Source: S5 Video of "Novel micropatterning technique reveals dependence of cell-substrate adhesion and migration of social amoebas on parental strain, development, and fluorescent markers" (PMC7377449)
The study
The authors make coverglasses with parallel stripes of glass and of polyethylene glycol (PEG) gel, and compare adhesion and migration of Dictyostelium discoideum of different strains, developmental states and fluorescent marker lines on them.

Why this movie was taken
It follows developed AX4 cells (pulsed with cAMP for 5 h before plating) that express LimE-GFP, a marker of cortical actin filaments, and coronin-RFP. The frames are greyscale and look like transmitted light; no fluorescence is shown. Single panel. The pattern repeats one glass stripe about 25 µm wide and four about 10 µm wide, separated by PEG-gel stripes about 30 µm wide and 1.5 µm thick. The frames do not label which bands are glass. Micropattern experiments were imaged with a 10x objective. The clock runs from 00:00 to 15:00, probably min:s, over 31 frames (about 30 s apart if so). The length of the scale bar is not given for this movie.

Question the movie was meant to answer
Where are the cells relative to the two kinds of stripe, and how, if at all, do they move over time?

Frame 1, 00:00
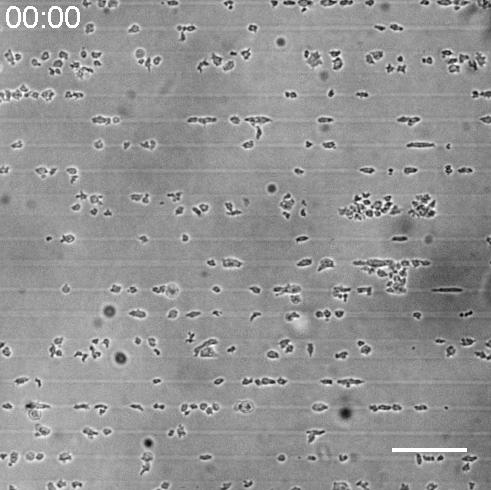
These are Dictyostelium amoebae brought by cAMP pulses to the aggregation stage, when, as known from other work, they polarise, express the cAMP receptor cAR1 and stronger cell-cell adhesion proteins, and can chemotax head to tail in streams. They crawl by actin-driven protrusion at the front and myosin II contraction at the rear, gripping the surface without classical integrin-based focal adhesions. Their grip is weak at this stage: in wild-type cells adhesion to glass falls at least tenfold in the first 6 h of development [PMC4172474]. LimE-GFP and coronin-RFP would report cortical actin, but neither is visible here. The experiment asks whether a hydrated PEG gel can confine cells to glass and steer their migration; on another PEG coating, Dictyostelium neither adhered nor migrated [PMC3916393].

At the start the cells are already sorted. They occupy one broad band followed by four narrow lines, repeatedly, which matches the glass layout, so the occupied bands are almost certainly glass and the nearly empty gaps PEG. On narrow stripes many cells lie in single file, some elongated along the stripe; on wide ones they scatter or clump in two dimensions. Confinement is incomplete: one cluster bridges two narrow stripes across the gel, a second, smaller group around a large round cell nearly does so, and a few cells hang off a stripe edge, perhaps held by neighbours rather than by PEG. Whether cells avoided the gel or detached from it before filming, and whether they are moving, this frame cannot tell.

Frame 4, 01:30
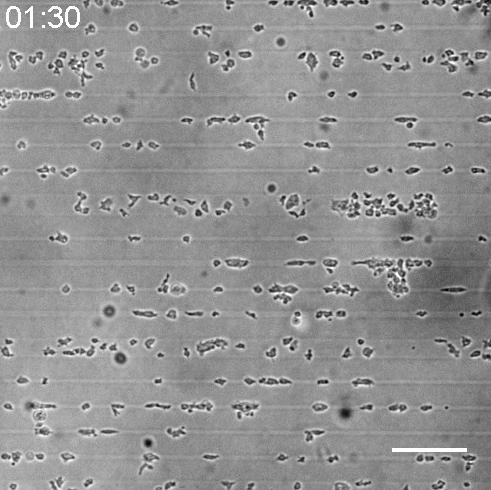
The developed amoebae are actively crawling, and most of their travel follows the glass. Within 90 s single cells on narrow stripes shift along the line in either direction, the fastest at roughly 15 µm/min judging from the stripe spacing. Roughly twice as many shift toward one end of the stripes as toward the other, so travel is mixed but may not be wholly undirected. Narrow glass probably guides the cells because protrusions over its edge find less to grip and the lengthwise ones are stabilised. Cells also make and break contacts: one file splits, while two clumps on a wide stripe become joined by intervening cells.

The gel is not an absolute barrier. One cell at the edge of a wide stripe folds, straightens and moves about 24 µm into the gap toward the next narrow stripe, ending elongated with no neighbour touching it. That weakens my earlier suggestion that cells over PEG are merely held by neighbours. Its elongation along the path suits crawling on a weakly adhesive gel, but passive movement of a barely attached cell is not excluded, because in the same study's movie on uniform PEG gel developed AX4 cells fail to adhere. From a crowded wide stripe, two thin cells also swing out over the gel. The two-stripe cluster still bridges its gap.

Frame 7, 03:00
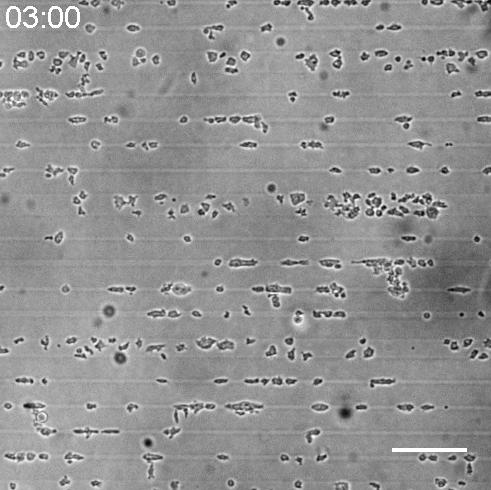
The amoebae make their first visible crossing of the PEG, and they do so as a chain. Thin cells hanging from a crowded wide stripe reach the neighbouring narrow line by 02:30, beside a pair already there. One lies along the glass by 03:00, lengthening the file, while cells behind it still span the gap and their link to the wide stripe is breaking. Probably the leading cell gripped glass and cell-cell adhesion drew the next ones after it.

Elsewhere the amoebae keep crawling along the glass, and where they meet on a narrow stripe they often stay in contact. Previously separate cells or short files have joined end to end, while one long file broke into two compact clumps. Adhesion proteins expressed at this stage probably stabilise these contacts, but cells confined to one dimension also simply run into each other. Travel still goes both ways, though again with more cells heading toward one end, so a weak shared cue cannot be excluded.

The lone cell over the gel has stopped advancing and slipped about 5 µm back toward its wide stripe while shortening, probably because it gains little traction on PEG. The older two-stripe bridge persists.

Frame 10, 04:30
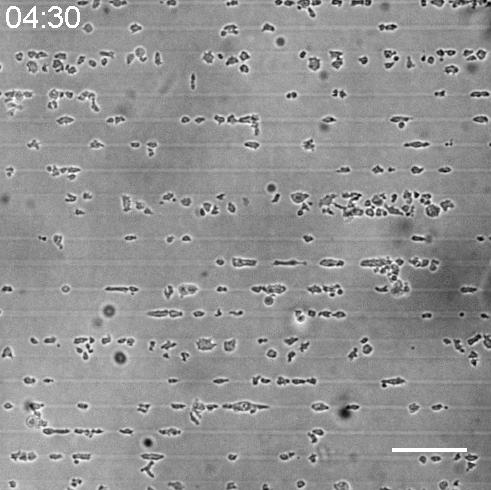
The amoebae complete the chain's crossing from the wide stripe. By 03:30 the gap is empty above and the narrow file, earlier a pair, has become a larger group whose elongated cells hang over its far edge toward the next stripe. The cells that spanned the gap almost certainly joined it, so cell-cell contact can carry several cells across PEG within about a minute and a half of first touching glass. The older two-stripe bridge persists but has thinned to a neck, as a cell spreads out from its lower end along the glass. Cell-cell adhesion probably holds such bridges up while traction on glass pulls them apart.

The lone cell over PEG is advancing again, by about 5 µm in 90 s, so its slip was not a final retreat. That is close to the median displacement of cells on narrow glass, about 4 µm, although the fastest there cover several times more. What sets the lone cell apart is therefore not its speed now but that it has gained almost nothing since 01:30. Elsewhere, a cell hanging from a narrow file has rounded up over the gel, consistent with poor spreading there. Files still join and break, without visible streaming toward a centre.

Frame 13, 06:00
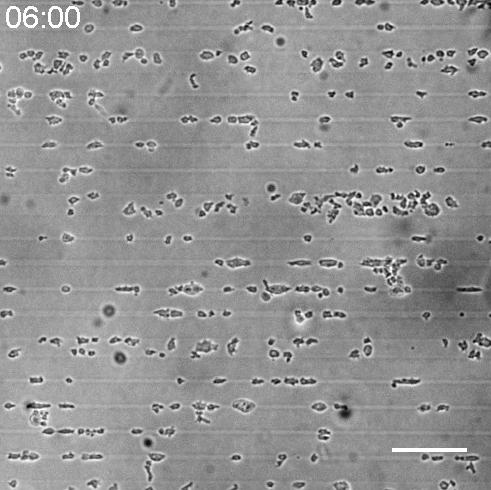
The amoebae still travel mainly along the glass, but cells tethered to neighbours now reach farther over the gel than the isolated cell does. The group that crossed from the wide stripe first draws in, then swings its lowest, elongated cell across the PEG toward a cell pair that had stayed put on the next stripe. That cell looks pale at 06:00, so it is probably moving or lifted out of focus rather than gripping the gel. A second chain has reached, or nearly reached, a cell on its neighbouring stripe. Neighbours anchored on glass probably supply the grip that PEG lacks, as cell-cell adhesion holds the chain together.

The lone cell over PEG made almost no net progress and bent into a hook, so it is still deforming without much traction. The older bridge remains narrow, while the cell spreading from its lower end has moved clear along the glass; a second, smaller bridge around a large round cell has lost its lower contact. One very large body, either a clump or a giant cell, drew in its pointed ends to about half its length, so elongation along narrow glass is reversible.

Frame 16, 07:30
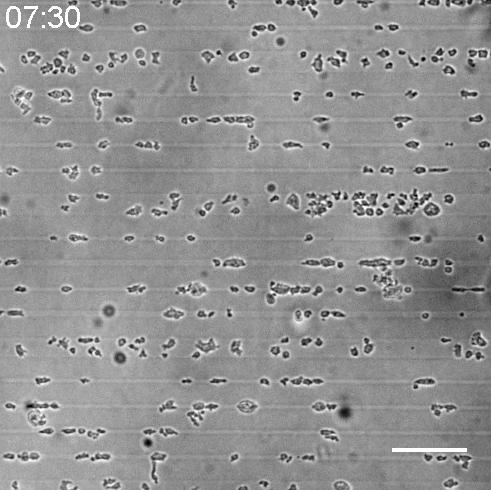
The amoebae make a second crossing of the PEG, again through a hanging chain. The elongated cell at the tip of one chain lets go of its upper neighbours by 07:00 while touching a cell on the stripe below, and by 07:30 it has gathered against that cell with only a short end still over the gel. The upper file keeps a small overhang. Contact with a cell anchored on glass probably gave the hanging cell enough hold to pull its rear free.

Reaching the next stripe does not always complete a crossing. The swinging elongated cell noted earlier touches the pair below, then loses it as that pair moves along its own stripe, and now hangs straight down with its tip about at the glass. A third chain extends to about its neighbouring stripe, then folds back. Traction on glass and cortical contraction probably overcome the cell-cell adhesion in these links.

The lone cell has straightened and gained about 5 µm, bringing its front near the next narrow stripe, so an isolated cell can reach as far as a chain. The older bridge persists, barely attached above. Cells overhanging a crowded wide stripe have drawn back inside its edge, and one long body on narrow glass thins at its middle, either two cells separating or one being stretched.

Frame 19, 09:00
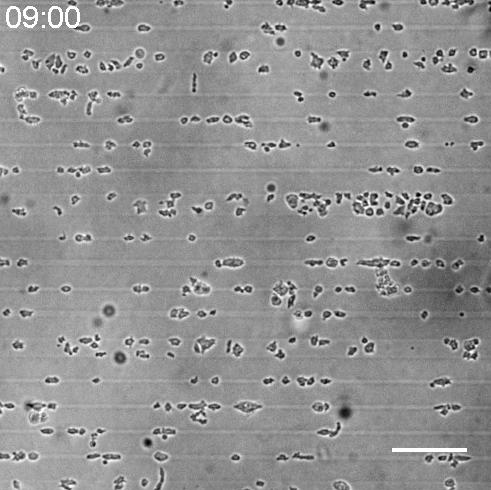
The amoebae remain guided by glass, but cell contacts and individual crawling both help some span the PEG. The group on narrow glass that took in a cell from a hanging chain spreads along the stripe and separates, so that crossing holds. A hanging cluster gains a bridge partly because a cell pair on the next narrow stripe crawls toward it and joins. At another narrow stripe, a hanging chain parts, leaving a large body rounded on its original glass while an elongated cell ends with its front over the neighbouring wide stripe. Its rear is still over the gel, so this crossing is not finished; the front probably gained grip before the rear let go.

The lone cell stretches at both ends to span most of its gap, rather than moving bodily across. The elongated cell that had hung as far as the glass shortens, so reaching an edge does not ensure capture. The older bridge compacts into a thicker column, probably through contraction and rearrangement.

The thinning long body separates into two rounded cells, making two parting neighbours the likelier explanation. A very large body again extends pointed ends along narrow glass.

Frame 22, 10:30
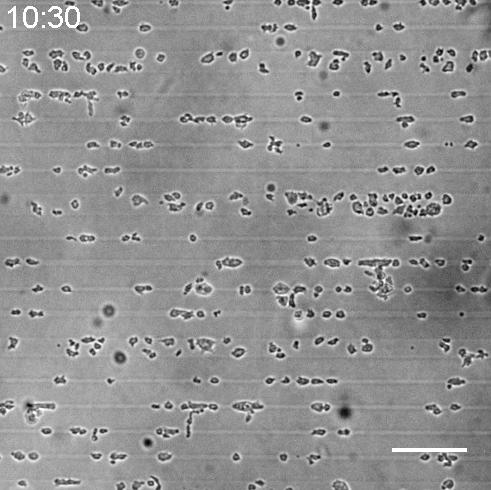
The amoebae complete two more passages across the PEG. The bridge that the approaching pair had joined breaks at its upper end by 09:30, and the cells that hung there, probably two, stay with the pair and gather on the lower glass. The elongated cell whose front had reached a wide stripe brings most of its body out of the gap and curls beside a cell there, as expected if glass and a neighbour let its front pull the weakly held rear free. So a hanging cell can cross either by being captured by neighbours or by getting its own front onto glass.

The lone cell fails to cross: its lower end draws back and it tilts, then within the last 30 s it is gone from the gap. No cell occupies its goal on the narrow stripe, and no new cell appears on the wide stripe beside it, so it probably detached and floated off, as weak adhesion to PEG would allow.

Another hanging cluster progressively stretches into a thin chain reaching the next stripe, where no cell meets its tip, so capture by neighbours is not needed for reaching. The oldest bridge persists but loosens into ragged, separately protruding cells.

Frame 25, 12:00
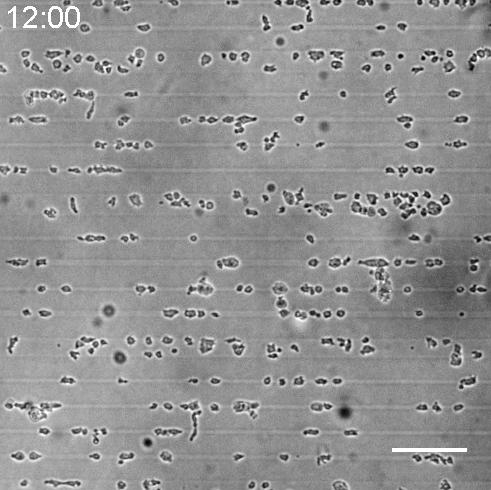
The amoebae keep the stripe pattern, but adhesion between them lets hanging groups go on probing across the PEG. One pair hanging below a large rounded body stays beside it for a minute, then lines up into a column within 30 s, its lower cell now on the next narrow glass. A cell already settled there is close by, so grip on glass or contact with it could have helped.

Reaching glass still does not guarantee grip. The thin chain noted earlier swings sideways and back with its tip at or past the next stripe, without spreading along it; its tip is probably poorly attached. Elsewhere an elongated cell hanging from a narrow file swings sideways, looking pale as if moving or lifted, and within 30 s hangs down again toward the glass. So quick a swing suggests that it is tethered at its upper end and barely touches the gel. Another hanging cell is drawn back toward its file.

The oldest bridge repacks from ragged cells into a compact column, so its loosening was not the start of breakup. On a wide stripe one cell elongates across the glass, supporting stripe width as the main source of alignment on the narrow ones.

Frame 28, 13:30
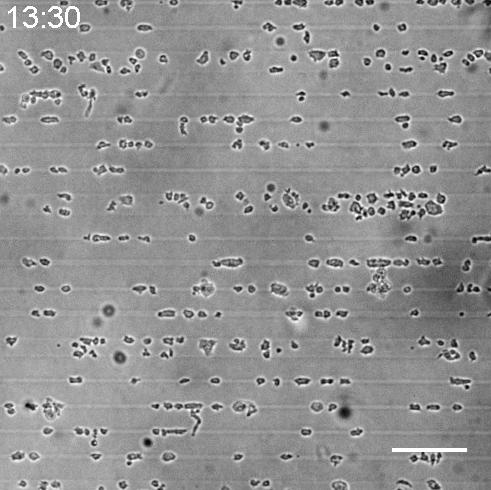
The amoebae turn one linked column into another passage across the PEG, while some cells come loose altogether. The lower cell of the column below the large rounded body stretches along the lower glass toward the settled cell, and by 13:00 the link to the upper stripe is gone and the two cluster. The round middle cell disappears from the gap in the same 30 s. A similar round body, with a similar small attached speck, sits on the next wide stripe at 13:00 only and is gone by 13:30. It may be the middle cell floating free, since it would have moved about 70 µm, far too fast for crawling.

Another hanging cell also moves abruptly. It hung from a wide stripe above an occupied narrow one at 12:00; by 12:30 an elongated cell, probably the same, lies beyond that narrow stripe over the next gap, where it shortens again. Passing glass without settling argues for poor contact with the surface.

Other excursions remain reversible. The tethered elongated cell shortens, then reaches almost to the next glass again. The thin chain kinks without spreading at its tip. One cell group newly hangs off narrow glass, while another returns into line and separates along it. The oldest bridge pulls its overhanging lower end back and broadens along the lower glass, so it is still remodelling around anchored ends.

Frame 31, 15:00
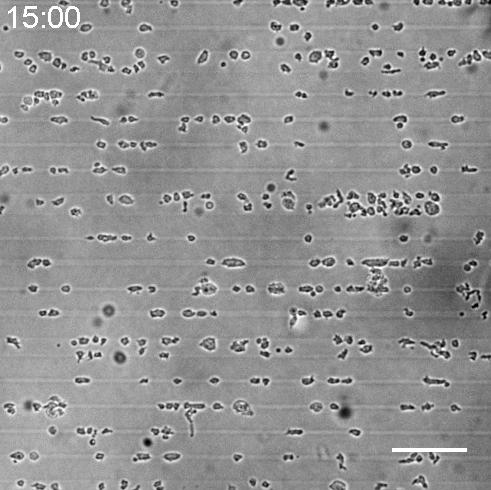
The amoebae complete their clearest single-cell passage across the PEG. The elongated cell long tethered to a narrow file swings sideways, appears to part from its group about 30 s later with one end already at the next narrow stripe and the rest bent over the gel, then lies along that stripe by the end. No cell touches its landing place, so the neighbours I suggested as helpers are not required; probably its front gripped glass and the weakly held rear followed.

Elsewhere traction remains limiting. The thin chain straightens, yet its tip still does not spread. A hanging cell loses its partner and stays rounded over the gel, while other cells swing out from narrow glass in a new hooked chain. The oldest bridge persists as a cell apparently leaves its lower end along the glass.

One curled cell appears within 30 s at the edge of a narrow stripe, mostly over gel, faster than crawling would explain; it may have settled from the medium. After 15 minutes cells still occupy mainly glass. Along narrow stripes, cells near the two ends of the filmed stretch now move mostly inward, toward each other. That may be a weak attraction, perhaps to self-made cAMP, but no streams or growing centre are visible.

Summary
The aggregation-competent amoebae crawl by gripping glass and apparently get much weaker traction on PEG, so the stripe pattern confines and steers them. At 00:00 they already occupy one broad band and four narrow lines per repeat. Through 15:00 they shuttle both ways along narrow glass, join and leave files, and move in two dimensions on wide glass. Travel is mixed but not perfectly balanced: roughly 1.7 times as many cells on narrow glass move toward one end as the other, mostly in the first 10 minutes, and by the end cells near both ends of the field move mostly inward. No streams form.

Some cells reach over the gel. A lone cell entered a gap by 01:30, made almost no net progress in the next 8.5 minutes, then vanished by 10:30 without a visible landing, probably detached. Hanging chains, probably held by cell-cell adhesion, often reached the next stripe, and many retracted or broke. A chain crossed from wide to narrow glass by 03:30, one cell joined a neighbouring stripe by 07:30, probably two did by 09:30, one reached wide glass by 10:30, one landed by 13:30, and the clearest lone landing came by 15:00. Probably the front or a glass-anchored neighbour gave grip and the weakly held rear followed. The oldest bridge thinned, compacted and remodelled but persisted.

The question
The cells are mainly on the presumed glass, from 00:00 to 15:00, and move mostly along it. On narrow stripes movement along the stripe is about five times larger than across it; on wide ones it is less than twice. Few cells enter the PEG gaps; most excursions there are chains still linked to a stripe, and only a handful become crossings, spread over the whole movie. The movie answers location and motion clearly if the bands are assigned correctly; the one-wide, four-narrow repeat strongly supports that, although no label confirms it. It answers the cause only partly: sorting preceded filming, so avoidance, detachment and failed attachment cannot be separated. The study's movie of developed AX4 cells on uniform PEG gel, where they fail to adhere and clump, favours poor adhesion. Whether a weak chemotactic cue biases travel is open. Actin behaviour is not answered, because LimE-GFP and coronin-RFP are not shown.

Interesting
1. Hanging chains span PEG and deliver several of the crossings, and the oldest bridge lasts 15 minutes. Cell-cell adhesion may carry cells over surfaces they grip poorly. I am moderately confident, since a lone cell also enters a gap but never lands. Compare sparse with dense plating, and mutants lacking csA or TgrB1/TgrC1.

2. A thin chain reaches the next glass from about 10:00, yet its tip has not spread by 15:00, while another cell lands within about a minute. Tethered cells also swing sideways within 30 s, and some cells vanish or jump. Reaching glass may differ from gripping it, perhaps because cells hang above the surface beside the 1.5 µm gel. The difference is clear, its cause a guess. Confocal height imaging or interference reflection microscopy with LimE-GFP would show contact.

3. Very large bodies reversibly elongate on narrow glass (06:00, 09:00). They may be multinucleate cells, which become somewhat commoner in shaken culture [PMC12824319] and whose shape would follow confinement, or tight clumps. I am unsure which. Nuclear and membrane labels would decide, and varying stripe width would test the shape response.

